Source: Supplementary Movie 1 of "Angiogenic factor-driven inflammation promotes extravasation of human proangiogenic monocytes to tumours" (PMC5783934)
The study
The authors ask how subsets of human blood monocytes leave the vessels to enter tumours, using human tumour grafts in mice and live imaging of monocytes perfused over cultured human endothelial cells (HUVEC).

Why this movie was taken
It is part of the basic description of the flow assay. A HUVEC monolayer was activated beforehand (the stimulus is not stated for this movie). Left panel: phase contrast, with clock. Middle: a fluorescent, non-blocking antibody against VE-cadherin (green), marking endothelial cell junctions. Right: merge. The monocytes carry no colour in these panels. In the general protocol, buffer flows first (0.05 Pa), human monocytes are delivered from about 1 min for 5 min, then buffer again. The authors' phase-contrast key: captured monocytes are bright; crawling ones on top are grey to dark with bright edges; those beneath the endothelium are completely dark and flat. The clock runs from 00:00:00 to 00:16:20, 99 frames, about 10 s apart. Scale bar 10 µm.

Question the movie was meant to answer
Under flow, where do monocytes cross the endothelial layer, relative to the labelled cell junctions?

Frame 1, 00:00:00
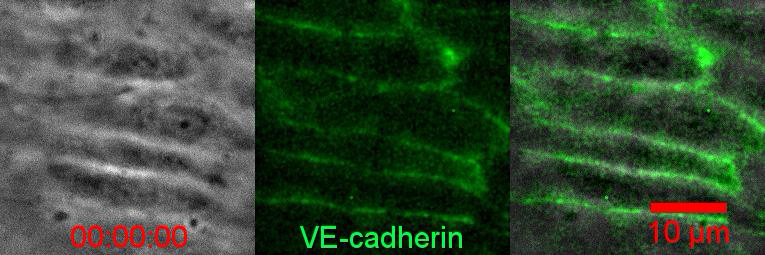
The endothelial cells form a continuous, already activated barrier here, with no monocyte on them yet. VE-cadherin molecules on neighbouring cells bind each other across the border and connect through catenins to actin, holding the sheet together while still allowing junctions to loosen and reseal. The labelled antibody does not block this adhesion, so it reports where the junctions are.

The HUVEC lie as narrow, roughly parallel cells, outlined by long VE-cadherin lines. The label is uneven along the borders and heavier at some cell ends and meeting points, probably where membranes overlap or several cells join. Faint stretches may be thin or out-of-focus junctions, so they need not be gaps. Phase contrast shows endothelial nuclei with dark nucleoli; with no monocytes delivered yet, these dark areas should not be mistaken for cells beneath the sheet.

In other work, activated endothelium displays selectins, ICAM-1, VCAM-1 and chemokines that let monocytes tether, arrest by integrins and crawl in search of an exit. They may then pass between cells, where VE-cadherin is moved to the margins of the pore (PMC4737874), or through a cell body, leaving the junction line unbroken. The test is whether a monocyte's change from bright to dark and flat coincides with a VE-cadherin gap.

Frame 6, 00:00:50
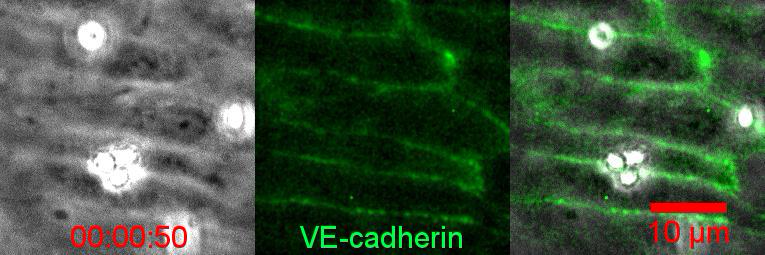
The activated endothelium has begun meeting monocytes. For the first 40 s the monolayer stays bare, then within a single 10 s step a lone monocyte, a cluster of about three and others at the field edges appear together, as the delivered suspension arrives. All are round and very bright, so they lie on or just above the luminal surface and have not yet spread. One frame cannot separate firm arrest from slow rolling or simple passage. If they are held, selectin and VCAM-1 tethers followed by integrin binding probably do it. The cluster may have arrived as a clump, or one adherent cell may have caught the others.

The VE-cadherin borders keep their pattern, so landing has not visibly opened the junctions. The cluster lies over the narrow cells' borders, one of which was already dim there at time zero, so that faint stretch is not a monocyte-made gap. Landing near a border does not yet reveal the exit route.

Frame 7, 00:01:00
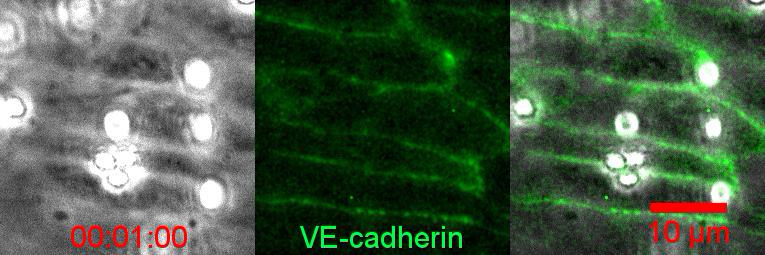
The endothelium holds some of the arriving monocytes while others pass on. The cluster of about three stays in place for the full 10 s, consistent with firm integrin-mediated arrest, although its cells remain round and bright and have not spread. The lone monocyte has left its spot, so its bonds were probably brief, selectin-type tethers, or it was only passing close to the surface. Several more round, bright monocytes have appeared, but at this interval new arrivals cannot be told from cells that rolled in. Blurred, ringed ones are probably still in the stream above the monolayer.

The VE-cadherin lines are unchanged. One newcomer sits by the strongly labelled cell corner and another by a labelled cell end, while others lie over cell bodies. Contact near a junction has therefore not opened it, and no monocyte has darkened or flattened to suggest crossing.

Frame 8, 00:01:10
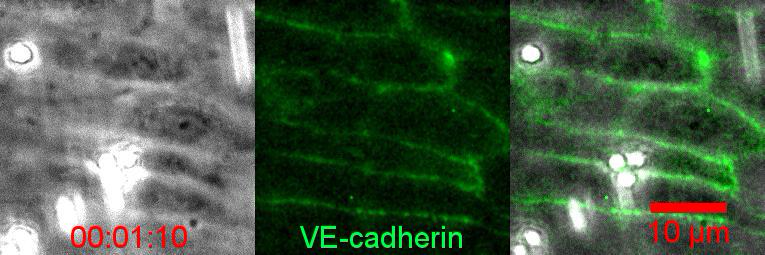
The endothelium is holding only a minority of the monocytes that reach it. The cluster of three keeps its place with flow running past, which strengthens the case for firm arrest, probably through integrins binding ICAM-1 and VCAM-1. Its cells are still round and bright, so none has visibly spread. All the other monocytes seen 10 s ago, including those at the strongly labelled corner and the labelled cell end, have left their spots; some of them may never have tethered. A new round one now sits over another endothelial cell, and whether it will stay is unknown.

Other monocytes are smeared into streaks by moving during the exposure, revealing that flow runs across the long axis of the endothelial cells. The unequal streaks suggest different speeds, probably faster in the stream and slower near the surface.

VE-cadherin is unchanged, even where monocytes left the corner, so these brief encounters left no visible gap.

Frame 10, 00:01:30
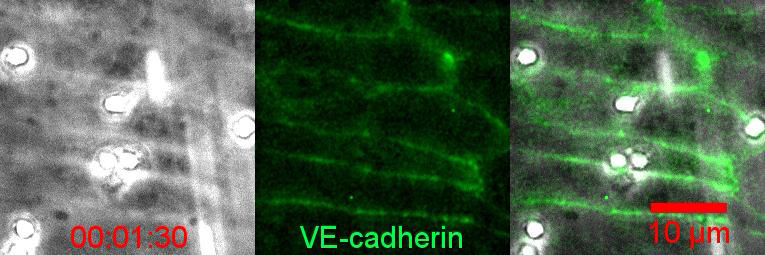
The endothelium is now retaining more monocytes, although arrest is still being tested cell by cell. The monocyte left in doubt 10 s after landing has stayed for 20 s, shifting by far less than its own diameter, so it is firmly held, perhaps creeping or slightly pushed by flow. Another has held near the lower edge for at least 10 s.

In the cluster, a fourth monocyte briefly joined, possibly caught by the adherent cells, but was gone from that spot 10 s later. The upper two remain bright and round. The lower one lost its bright, round profile in the last 10 s, leaving an irregular grey patch: it may have detached or begun to spread, and the next frames should decide.

Newcomers include an elongated monocyte near an upper border, either deforming or still moving. VE-cadherin shows no new break, including along the already dim stretch beneath the cluster, so there is no evidence of crossing yet.

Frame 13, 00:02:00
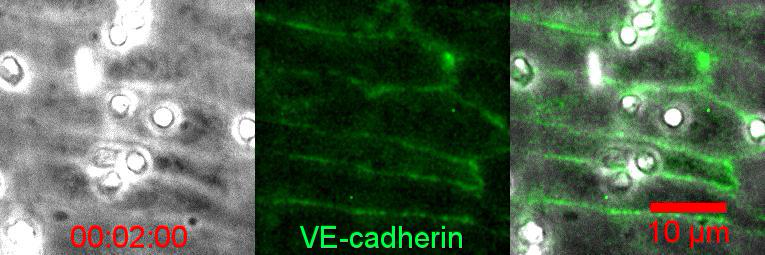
The first captured monocytes are changing from round, arrested cells into spread ones, a step that normally precedes crawling. In the cluster, the lower monocyte, which I thought might have detached, is still there with a grey body and bright edges. The upper-left one has followed within 30 s and is now a flatter, textured grey cell, while the upper-right one remains bright and round. The cells are therefore not in step. Integrin engagement and actin-driven protrusion probably flatten them, increasing adhesion and reducing drag.

At the left edge, another monocyte has dulled inside and shifted by about half its diameter along the flow axis, through crawling or being pushed. The elongated monocyte beside the upper border has rounded up and held its place, and a new group near the top has held for 20 s.

None is completely dark, so spreading is still luminal. VE-cadherin shows no lasting new gap beneath the cluster, so spreading over borders has not visibly opened them.

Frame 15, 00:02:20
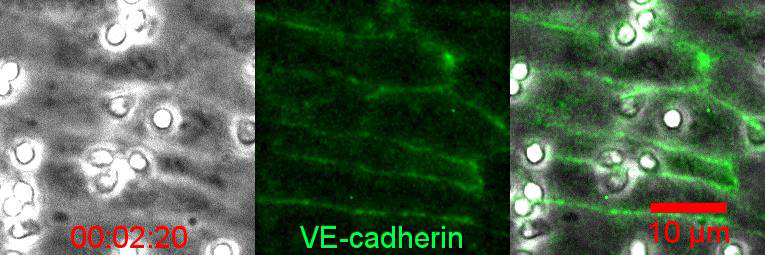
Spreading is now extending beyond the first cluster, and each monocyte follows its own timetable. The one beside the upper border has gone from round to wedge-shaped in 20 s, keeping a bright, thick body while a thin grey margin reaches out along the border. This is probably an actin-driven lamellipodium, an early step toward polarised crawling. The monocyte at the right edge has also turned grey inside, whereas its round neighbour over an endothelial cell body is still unspread.

Spreading is not simply one-way: the upper-left cluster cell has regained a bright centre within a grey fringe, perhaps as its body rounds up or shifts. The left-edge monocyte is bright again too, so its earlier dulling was not lasting spreading.

Delivery continues, with a round newcomer holding for 10 s near the left edge and a larger group gathering below it. VE-cadherin shows no new gap, even beside the wedge-shaped cell, and none has become fully dark, so I see no crossing yet.

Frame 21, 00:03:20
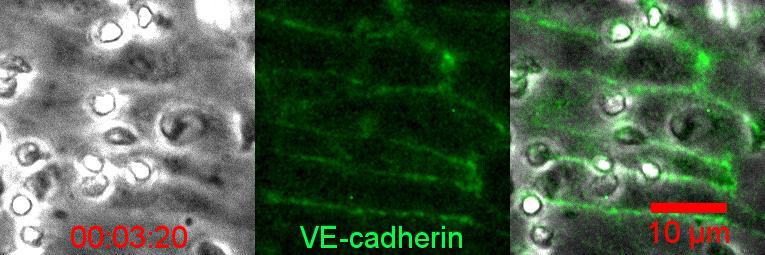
The monocyte over the endothelial cell body is spreading and probing the surface. It stays bright and round until 02:40, dims within 10 s, then spends 30 s becoming a flatter, hooked shape with dark parts extending over the endothelial nucleus region. Actin-driven protrusion explains this best: its bright rim and grey interior are those of a cell crawling on top, so it gives no clear sign of transcellular passage, although a start of one cannot be ruled out. No labelled junction lies there and nearby borders are intact.

The wedge-shaped monocyte has rounded up and moved steadily sideways to the flow, which points to active crawling; its grey margin was therefore temporary. A newcomer captured at 02:30 is spindle-shaped and dark-centred by 03:10, so capture to spreading took about 40 s. It lies by an already faint border stretch, giving no clear gap. Near the top, one of a pair of bright monocytes sends out a dark extension from 03:10. The right-edge cell has darkened too, but is partly out of view. The cluster persists.

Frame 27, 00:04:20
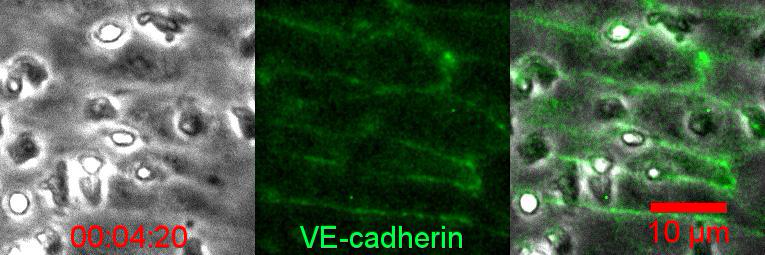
A monocyte on a border beside the cluster now coincides with a local loss of VE-cadherin, the first sign of a junction opening. Its body shrinks between 03:30 and 03:40 to a small bright bead, later with a grey skirt around it. The stretch of border under the bead, well labelled at the start, falls from 04:00 to less than half the level expected from general fading, while the adjoining stretch keeps its label. The cell is probably entering between the two endothelial cells, though membrane lifted out of focus could also dim the line.

At the left edge, the upper of two touching monocytes darkens quickly from 04:00 and is mostly dark by 04:20, perhaps also going under. Above the strongly labelled corner, a monocyte turns dark and elongated within 20 s but keeps a grey interior and bright beads, so its level is uncertain. Another dark monocyte near the left edge is briefly waisted at 04:10, through squeezing or ordinary crawling. The spindle-shaped one becomes bright again, so its darkening was reversible.

The monocyte over the cell body has compacted, regained a bright spot and begun to shift, which fits crawling on top.

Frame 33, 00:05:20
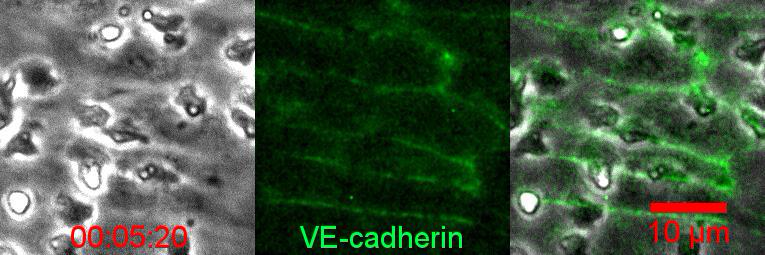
The endothelium now has two local VE-cadherin gaps, each beneath a monocyte. At the cluster, the gap persists while the small bead over it shrinks further and its grey skirt becomes a dark, flat spindle along the border, as if the body were being squeezed through, probably by actomyosin. Near the top, the border under a round monocyte loses its label by about 05:00, just as that cell's bright body starts to shrink.

At the left edge, the upper monocyte is wholly dark and flat from about 04:40 and stays so, making it the earliest probable crossing to finish. Above the cluster, a bright oval monocyte begins to darken within 20 s and sends out a dark, pointed extension. In the cluster, a two-lobed monocyte, or two touching cells, brightens below as its upper lobe dwindles, and a dark sheet spreads from that end by 05:10, as lamellipodium or as an under-endothelial front.

The monocyte that had probed over the endothelial nucleus crawls about one cell diameter toward the border below the strongly labelled corner, still carrying a bright bead. It has left the cell body without crossing there.

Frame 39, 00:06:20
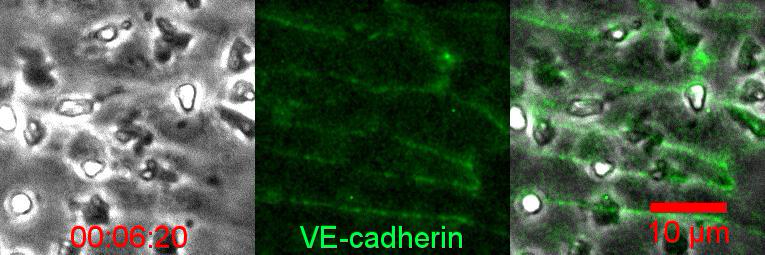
The monocyte that had probed over the endothelial nucleus has now reached the border below the strongly labelled VE-cadherin corner. It rounds into a bright, compact body between 05:30 and 05:50 and stops close to where three labelled borders meet, so it crawled from a cell body to a junction rather than crossing where it first spread.

Above the corner, the monocyte dark since 03:40 gains a growing dark lobe as its grey, bright-edged part dwindles, probably finishing its passage. In the cluster, the two-lobed monocyte's bright body shrinks steadily to a small bead while its dark sheet rounds out and persists, as expected if the cell pulls itself through a narrow opening, although broad luminal spreading remains possible. The top-border monocyte has shrunk to about half its bright area, and VE-cadherin stays absent beneath it and beneath the older bead beside the cluster.

Darkening alone proves reversible: a monocyte above the cluster darkens by 05:40 and is bright-edged again by 06:20, and a dark one at the left edge regains bright edges by 05:50. A lower monocyte, nearly black by 05:50, changes shape beside the lowest border, whose label continues past it. One monocyte stays round, arrested without spreading.

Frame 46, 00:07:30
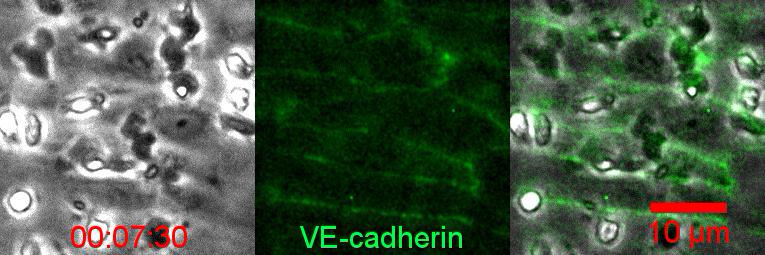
The clearest crossing so far is now under way next to the strongly labelled VE-cadherin corner, by the monocyte that had crawled there from over an endothelial nucleus. It becomes notched by 06:30 and shrinks from about 07:00 as a grey body appears beside it, and by 07:30 only a bright bead remains on a rounded dark cell. This one-way exchange within 30 s suits a cell body squeezing through a narrow opening and spreading underneath, probably driven by actomyosin. It lies against the meeting point of three labelled borders, favouring a junctional route, but no VE-cadherin gap is resolved here.

The monocyte above the corner becomes wholly dark by about 06:40, so it has probably finished crossing, and dark cells there keep changing shape, consistent with migration beneath the endothelium. Beside the original cluster, a lobed monocyte loses its last bright edges between 06:40 and 07:00 and stays dark, near a border stretch that was already faint.

The older bead beside the cluster and the bead on the top border still sit in VE-cadherin gaps, and the two-lobed monocyte also keeps its bead, so these crossings are incomplete. The lower, nearly black monocyte regains bright edges by 07:10, so it was probably luminal, unless it re-emerged.

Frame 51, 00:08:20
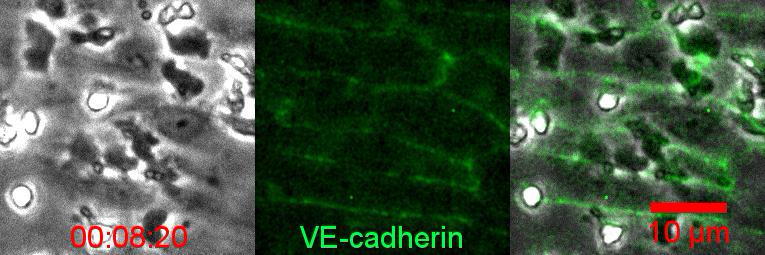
The monocyte at the strongly labelled VE-cadherin corner has probably finished crossing. Its last bright bead shrinks to a faint ring by 07:40 and is gone by 07:50. The cell then stays wholly dark and flat for 30 s, lengthening with changing lobes, as expected of a cell migrating beneath the endothelium. From first shrinkage, this took about 50 s. The labelled border curves across this dark cell and looks continuous, even clearer by 08:20, so any opening was either too small to resolve or quickly resealed. The location favours a junctional route without excluding a transcellular one nearby.

The two-lobed monocyte's bead also dwindles to a small remnant beside a dark, lobed body, so its crossing is nearly complete.

Others go the opposite way: the bright monocyte above the cluster withdraws its grey extension and rounds up by 08:10. Of the dark cells above the corner, the lower broadens and stays dark, but the uppermost seems to become bright-edged by 08:00, so I was probably wrong to place it underneath.

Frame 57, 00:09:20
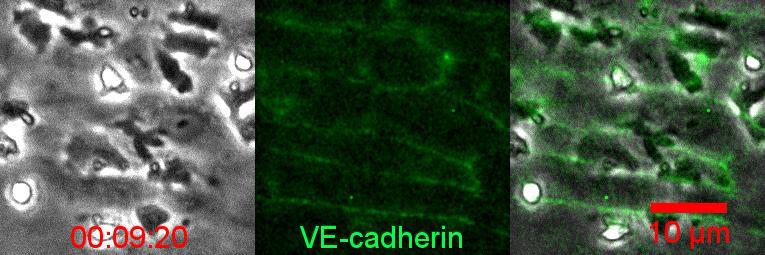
Another monocyte is probably crossing, this time at the left edge. It is bright and oval until about 08:40, then shrinks steadily to a small bead by 09:20 while a dark body spreads and deepens beside it. This one-way transfer resembles the corner crossing and probably reflects actomyosin squeezing the cell body through a narrow opening. VE-cadherin is patchy there, without resolving a gap.

The monocyte above the cluster shows why persistence matters: it spreads grey with a small bead at 08:40, then becomes bright and triangular by 09:00. A bead beside a grey body is therefore not proof of crossing. The two beads that sit in VE-cadherin gaps, on the top border and beside the cluster, are better evidence, because the junction has changed as well as the cell.

At the top, a bright-edged monocyte becomes dark and elongated within 10 s at 09:10, perhaps by crossing, perhaps only by spreading. The corner monocyte straightens but stays dark, consistent with migration underneath, although a small bead briefly reappears on it. The border over it stays as strongly labelled as before it crossed, so its passage left no lasting opening.

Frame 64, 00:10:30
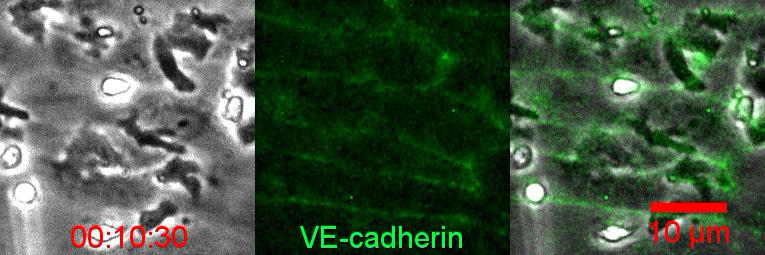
Two monocytes now look fully, or almost fully, beneath the endothelium. In the cluster, the broad, flat cell, probably the two-lobed monocyte, loses its last bead between 09:20 and 09:30. Its body then hooks, sends a dark lobe sideways and fades in contrast, as expected of a thinning, migrating cell. The left-edge monocyte tapers to a dark rod; a tiny bead still flickers at its tip until 10:10, perhaps a tail being pulled through last by actomyosin contraction.

Beside the cluster, the bead that had sat over a VE-cadherin gap since about 04:00 fades at 09:50, with only a small bright tip seen again near 10:20. Label in that gap partly returns from about 10:00, as if the junction were closing behind the cell. The gap on the top border stays open around its bead.

Nearby dark cells lengthen and bend over tens of seconds, consistent with crawling underneath; the corner monocyte becomes a crescent. At the right edge, a bright cell shrinks to a bead by 10:00, but too little of it is in view to call crossing. The monocyte above the cluster becomes a bright oval and is still luminal. Elsewhere VE-cadherin fades slowly and everywhere alike, as bleaching would do.

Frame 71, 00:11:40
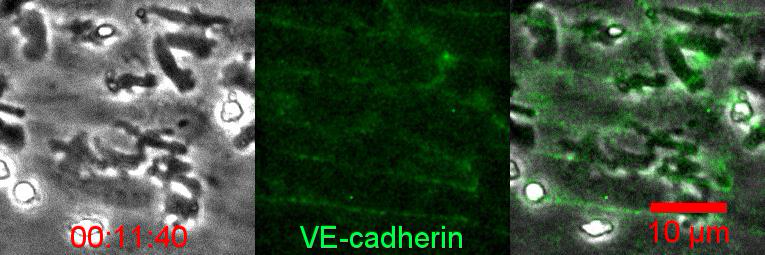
The monocyte above the cluster, which had repeatedly spread and rounded up, now appears to commit to crossing. Its bright oval body becomes compact by 10:50. By 11:20 it is a bead attached to a dark, elongated body, and by 11:40 only a small ring remains. This rapid transfer, after minutes of reversible probing, suggests that it found a passable site and squeezed through, probably by actomyosin contraction. Its bead sits on the border leading toward the strongly labelled corner, favouring a junctional route, but VE-cadherin there dims no more than along the rest of that border.

At the right edge, the upper monocyte's bead is gone by 11:00 and a broad, wholly dark cell comes into view, so it has probably finished crossing too. The bead near the top persists on its dark body, with VE-cadherin still absent beneath it, so that crossing is slow and its opening has been held for more than six minutes.

Dark monocytes elsewhere remain motile: the top one straightens into a long rod, and the broad cluster cell folds and extends a lobe, consistent with crawling underneath. The lower dark monocyte hooks and broadens, but its bright edges leave its level uncertain. The round monocyte near the left edge is still luminal.

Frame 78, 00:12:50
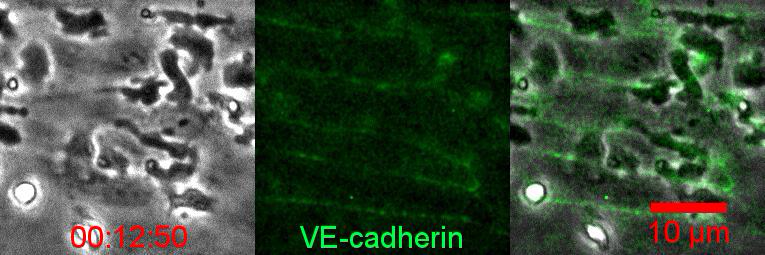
The slow monocyte on the top border finishes crossing, and the VE-cadherin gap beneath it begins to close. Its bead persists to 12:00, shrinks by 12:20 and vanishes by about 12:40, leaving a wholly dark, flat cell. Label then returns across the gap within the next 10–20 s, after more than seven minutes of absence. A junction that opens under a bead and refills when the bead goes is good evidence of passage between the endothelial cells. In other work, endothelial pores close directly behind a leukocyte through local RhoA and actomyosin (PMC4737874), which probably acts here.

The right-edge monocyte follows: round and bright until about 12:00, it shrinks to a bead while a dark body extends beside it. The monocyte above the cluster loses its small ring and stays dark and lobed, and the border at its site is fairly continuous, so any opening there was small or has resealed.

The corner-side rod bends into an S, consistent with crawling underneath. The lower monocyte becomes bright-rimmed and grey at 12:20, then flattens again, so it is probably still luminal. A cluster cell's ringed bead may be an unfinished tail.

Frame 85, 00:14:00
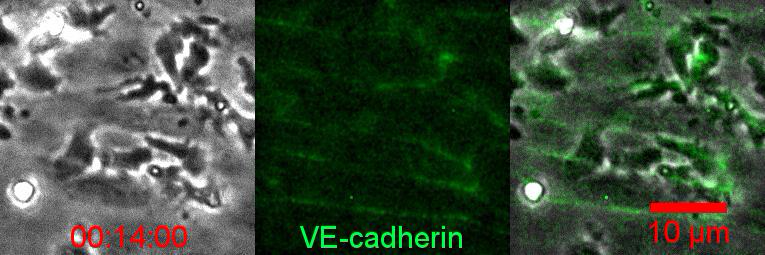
The endothelium reseals the top border while it still catches late monocytes. VE-cadherin runs as a thin line again across the former gap from 13:00, at roughly half to four-fifths of the level expected after bleaching, and the monocyte that passed there stays dark and flat nearby. The opening was therefore temporary.

About three bright, round monocytes appear together near the upper left at 13:00, perhaps as a clump from upstream, since protocol delivery should be over. By 13:40 a grey, textured patch appears among them, and by 14:00 one bright body is left, suggesting spreading, although some may have detached.

The right-edge monocyte nears completion. Its bead is two-lobed and elongated at 13:00–13:20, then shrinks to a small ring by 13:50 while the dark body lengthens. A cluster cell also loses one ringed bead, but its neighbour's persists.

Beneath the endothelium, the S-shaped monocyte straightens, then broadens alongside its neighbour around the strongly labelled corner by 13:40, consistent with continued crawling. VE-cadherin there persists. The lower monocyte stays bright-edged, probably luminal, and the round one remains unspread.

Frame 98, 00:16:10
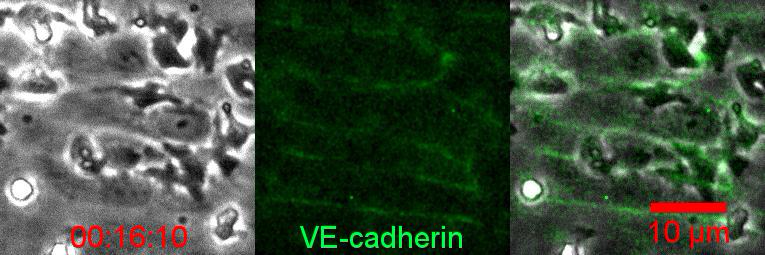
Monocytes that have probably crossed are now migrating beneath the endothelium more than newly entering it. Around the strongly labelled corner, dark cells push lobes toward the forked monocyte until about 15:30, then withdraw by 16:10, leaving bare endothelium between them. The forked cell draws its prongs together in the last 20 s. Such cycles of extension and retraction suggest actin-driven protrusion followed by actomyosin contraction.

Crossing is not always settled. In the cluster, a flat, dark cell gathers into a compact body from about 14:30, regaining bright beads and a bright rim. It may be rounding up in place, or part of it may be back above the endothelium. The right-edge monocyte still carries its small ring, so "nears completion" was premature; its tail may be stuck in the opening.

Near the upper left, a bright body shrinks to a dim, ringed shape after 15:30, perhaps starting to cross or only spreading. A monocyte by the lower labelled cell end darkens around 15:00 but is bright-edged by 16:10, so it is probably luminal; the round one remains unspread.

The VE-cadherin line leading to the corner looks largely continuous despite nearby crossings, which fits small or resealed junctional openings there.

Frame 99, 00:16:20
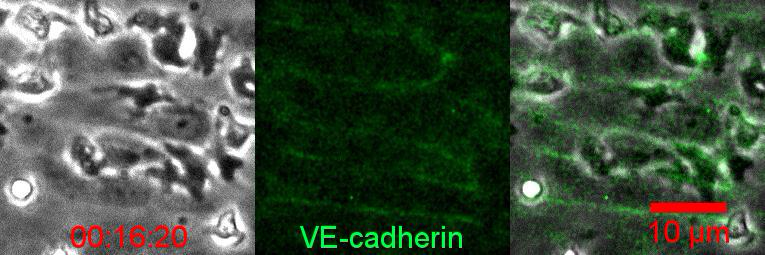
The monocytes are still changing shape as the movie ends, but no new crossing is completed in this last 10 s. The forked, dark monocyte gathers into a compact body while its right-hand extension thins and its tail stays drawn out along the border. This continues the retraction phase, probably by actomyosin contraction, beneath the endothelium. The dim, ringed monocyte near the upper left becomes a grey, textured patch with a small bright spot. Since similar darkening reversed earlier, it may be spreading rather than crossing. The left-edge cell keeps thick bright edges, so it is probably luminal, and the round one never spreads.

The right-edge monocyte keeps its ring, but its body looks greyer and bright-rimmed, which weakens my view that it is mostly underneath.

VE-cadherin lines persist, including the one beside the forked cell. Overall, the probable crossings cluster at or beside borders, and two of them coincided with local VE-cadherin gaps, one of which refilled afterwards. This supports a junctional route for those two; for the others, transcellular passage close to a border cannot be excluded.

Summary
Activated endothelium captures flowing monocytes, probably through selectins and then integrins, and its VE-cadherin junctions hold the sheet together while cells cross. The monolayer is bare until about 00:40, and bright, round monocytes arrive by 00:50. Many leave within seconds, while others arrest. From about 01:30–02:00, arrested cells spread, often reversibly, and crawl. From about 03:40, some become beads attached to growing dark bodies, as if actomyosin were squeezing them through narrow openings. Two beads sit in local VE-cadherin gaps, beside the cluster from about 04:00 and on the top border from about 05:00. The top gap closes when its bead vanishes at about 12:40. The quickest clear crossing, at the strongly labelled corner, takes about 50 s (07:00–07:50). Other probable crossings finish by about 04:40 at the left edge, 06:40 above the corner, 07:00 in the cluster, 10:10 at the left edge, 11:00 at the right edge and 12:50 above the cluster. Dark, flat monocytes then bend, branch and retract, consistent with migration beneath the endothelium. Some cells never clearly finish, and one cluster cell regains bright beads late. General dimming of VE-cadherin is steady and fits bleaching. The printed scale bar would make a round monocyte only about 3 µm wide, too small to be right, so distances are best given in cell diameters.

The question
Monocytes cross at or beside labelled junctions wherever the route can be read. The best evidence is the top border: VE-cadherin, continuous at first, disappears under one monocyte by about 05:00 as its bright body starts to shrink, stays absent while it is a bead, and returns from 12:40, when the bead is gone. A second gap opens under the bead beside the cluster from about 04:00 and partly refills after 10:00. The neighbouring stretches keep their label, and a bright monocyte resting on another border does not dim it, so neither bleaching nor cover by a cell explains these gaps. The corner crossing lies where three borders meet but shows no gap, so its opening was small, brief or just beside the junction. The early candidate over an endothelial nucleus (03:20) did not cross there; it crawled to that corner and crossed. No transcellular example is clear. Depth is inferred from phase contrast alone, narrow cells put most monocytes near a border by chance, and lifted membrane could mimic a gap, so the movie does not prove that every crossing is junctional.

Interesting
1. One monocyte spread over an endothelial nucleus, crawled to a point where three borders meet (about 03:40–05:50), rounded up and crossed within two minutes. It may have been searching for a weak or chemokine-rich junction. The path is fairly certain, the reason a guess. Test: track many cells against border maps, with integrins or junction tension altered.

2. Transfer time varies about tenfold: 50 s at the corner against more than seven minutes of open gap on the top border. A slow nucleus or tail, or tight endothelial confinement, may explain it; in other work endothelial RhoA and actomyosin confine and close such pores (PMC4737874). The durations are moderately certain, the cause unknown. Test: label nuclei, membranes and endothelial actin, image in 3D, and inhibit endothelial RhoA.

3. One monocyte stays round and nearly stationary from at least 03:20 to 16:20, despite neighbours spreading. It may be a different subset, poorly activated or damaged. Its persistence is certain, its identity unknown. Test: label subset markers and viability, and add chemokine.

